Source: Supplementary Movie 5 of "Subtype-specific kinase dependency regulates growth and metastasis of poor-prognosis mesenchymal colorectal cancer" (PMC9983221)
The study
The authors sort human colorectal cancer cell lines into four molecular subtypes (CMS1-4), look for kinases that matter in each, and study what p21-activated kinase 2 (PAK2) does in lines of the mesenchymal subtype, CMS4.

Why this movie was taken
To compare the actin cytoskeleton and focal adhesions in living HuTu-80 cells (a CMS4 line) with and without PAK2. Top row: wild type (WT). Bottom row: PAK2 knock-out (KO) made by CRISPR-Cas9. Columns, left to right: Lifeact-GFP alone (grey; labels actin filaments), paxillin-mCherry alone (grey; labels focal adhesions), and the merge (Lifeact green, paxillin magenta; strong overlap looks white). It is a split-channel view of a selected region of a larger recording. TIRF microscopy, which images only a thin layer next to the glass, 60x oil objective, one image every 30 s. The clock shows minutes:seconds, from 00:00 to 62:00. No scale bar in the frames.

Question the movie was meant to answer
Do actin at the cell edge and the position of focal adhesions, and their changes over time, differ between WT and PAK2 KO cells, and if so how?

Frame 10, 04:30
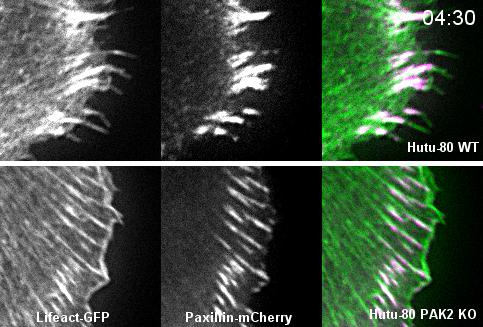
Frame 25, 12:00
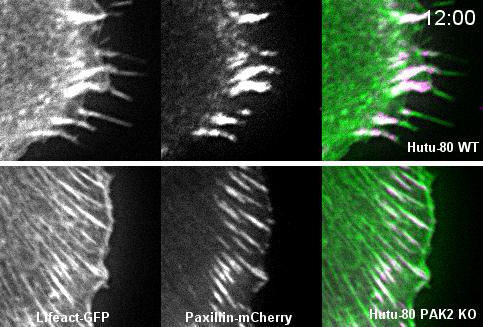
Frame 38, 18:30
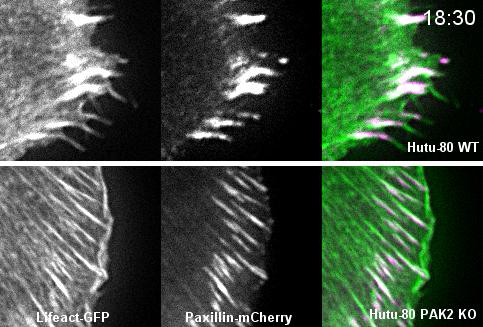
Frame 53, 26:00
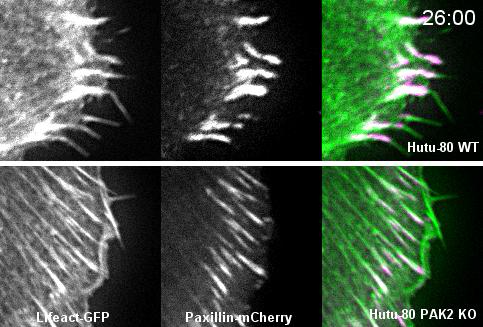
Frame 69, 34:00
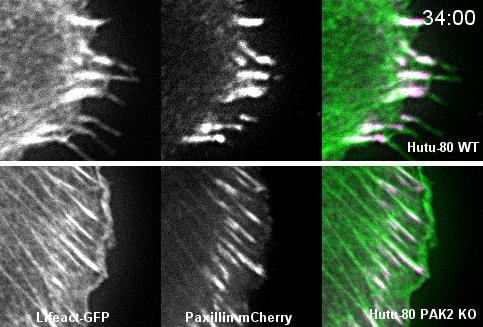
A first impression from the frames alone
An outlying filopodial paxillin contact slips inward, arrests as it brightens, then is bridged to an older adhesion on a different axis, making one bent adhesion. Frames: a faint paxillin spot appears far out at about 13:00, moves cellward and is bright and nearly stationary by 18:00-18:30. The older paxillin behind it lengthens obliquely, the gap fills, and by 23:00 the two form one hooked streak that keeps its bend to the end of the movie. Established: focal adhesions usually elongate along one straight axis of pull. Inference: a long adhesion may be assembled by joining separately founded contacts, with filopodia choosing the outer anchor and a curved actin bundle setting the path between them. The margin beside it stays concave and no lamellipodium is visible, which differs from maturation under an advancing lamellipodium.

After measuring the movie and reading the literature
Filopodial contacts slide in, join bent adhesions
In one wild-type colorectal cancer cell, three of four small adhesions that appeared ahead of the edge slid inward, brightened and became continuous with adhesions behind them, leaving a bend in each joined pair, but bent adhesions are common in this cell and true fusion is not shown.

What cannot be shown comes first. The movies cannot say whether two adhesions fuse, what pulls them, or whether filopodia choose the anchor. One proposed sequence, fast slip then brightening then slowing, was tested and held in only 1 of 4 contacts. Bends are also not special to this event: 30 of 48 elongated paxillin objects in the same wild-type cell, pooled over four times and so partly counted repeatedly, bend by 15 degrees or more, while a synthetic straight control gave 0 of 200.

What is seen is still definite. At 13 min a faint paxillin contact sits on a filopodium about 34 pixels ahead of the nearest inner contact. It slides cellward, fastest at 0.52 um/min, and its paxillin nearly triples between frames 35 and 37. It slows three- to fourfold but does not arrest. Stage drift is too small to explain this. Behind it an oblique paxillin arm grows, mostly new rather than old, where an actin bundle was already present. Gap signal rises from 29 at frame 38 to 221 at frame 49, dips to 123-136 near frames 56-58, and stays at 180-243 from frame 62 to the end. The two arms differ by 16-34 degrees from frame 50 on. The display saturates, so abutting plaques remain possible.

The same wild-type cell gave four isolated outer contacts. All four slid inward and brightened. Three of four became continuous with an older contact: the reported one, one at the upper edge and one lower down. Their arms differ by 28-35 and 9-17 degrees. The fourth did not join within 11.5 min. This is one cell. The knock-out cell has fewer bent objects, but one cell each, different display scaling and touching neighbours forbid a PAK2 claim.

The edge above the contact does not advance, yet a faint actin web appears below it as it brightens. Maturation beneath a thin veil, the published route, is therefore not excluded.

The source paper reports that wild-type adhesions lie at the edge and connect to filopodia; Fig. S3B pictures this region without comment. The nearest paper, PMC4167701, already has filopodial contacts elongating rearward and merging with clusters at their sides. What remains new is joining across two axes, 3 of 4 contacts in one cell. I judge it a new case of a known kind. Unsaturated raw data, photoconvertible paxillin and counts in many cells would decide it.

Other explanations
A) Two plaques abutting below resolution, never one adhesion (~40%). For: saturated display, constriction returning to 123-136 at f56-58, each arm keeps its axis. Against: minimum 180-243 for the last 30 min.
B) Published maturation under an advancing thin veil (~35%, can act together with the best explanation). For: faint web on the lower side at f36-42; actin web reaches contact B. Against: no advance above the streak; nothing passes the contact.
C) Filopodium landing in the TIRF layer with paxillin already in it (~15% contributor to the gap signal). For: Lifeact minimum behind the spot is 21-27 at f27-32 and 98 at f33. Against: gap paxillin stays low to ~f41 after Lifeact returns.
D) Bends come from chance touching of neighbouring adhesions and have nothing to do with filopodial founding (~40%). For: 30 of 48 elongated paxillin objects in this WT cell bend >=15 deg pooled over 4 times, far more than the 3 joins seen. Against: the three joins were each followed from separate contacts.
E) Drift, focus or splice artefact (<3% for the event). Drift 0.07 px/min in x, 0.26 in y; no repeated frames. Brightness dips in C near f115-121 may be focus; untested.

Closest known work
NEAREST: PMC4167701 (Hu 2014; opened). Same: contacts founded at filopodium tip or shaft elongate rearward, intensify, live long, and new clusters at their sides 'eventually merged' with them. Differs: beta3-integrin in fibroblasts, matures with lamellipodium cycling; in the sections read no inward slip followed by joining to a contact on another axis. Left as new: only that two-axis joining, 3 of 4 contacts in one cell.
PMC6345628 (Jacquemet 2019; opened): paxillin-positive filopodial shaft contacts form focal adhesions on lamellipodium advance; no joining in passages read.
PMC3136503 (Berginski 2011; opened): TIRF paxillin tracking handles 'true merge events' as routine; not tied to filopodia or bends in passages read.
PMC3817791 (Rac-null cells; opened): filopodia plus veils and near-normal focal adhesions without lamellipodia.
PMC8007706 (not opened; abstract): inward-sliding adhesions arrested when paxillin coupling is induced in an integrin mutant.

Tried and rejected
Against the reading: slip-brighten-slow order, 1 of 4. Bend census: WT 5/10, 7/9, 9/14, 9/15 elongated paxillin objects bend >=15 deg at f1, 40, 80, 120 versus KO 5/25, 7/30, 5/33, 8/26 at threshold 110; synthetic straight controls 0/200. So bends are common in this WT cell and not evidence of fusion; the WT excess is one cell per genotype, objects recur between times, and display scaling and touching neighbours confound it, so no PAK2 claim is made. Track E (left filopodium) excluded: it is the tip of an existing streak.
My first report called B's join unmeasured and much straighter; a stable seed shows it joins and bends. It also said actin and paxillin rise together; actin comes first.
Drift as cause rejected. KO outlying-contact count 0 is not a rate: KO adhesions lie inside the actin edge. MDST8 scan (7 WT fragments, 73 KO, mask failures) discarded. MDST8 KO contact overtaken by lamella grows straight, by eye.

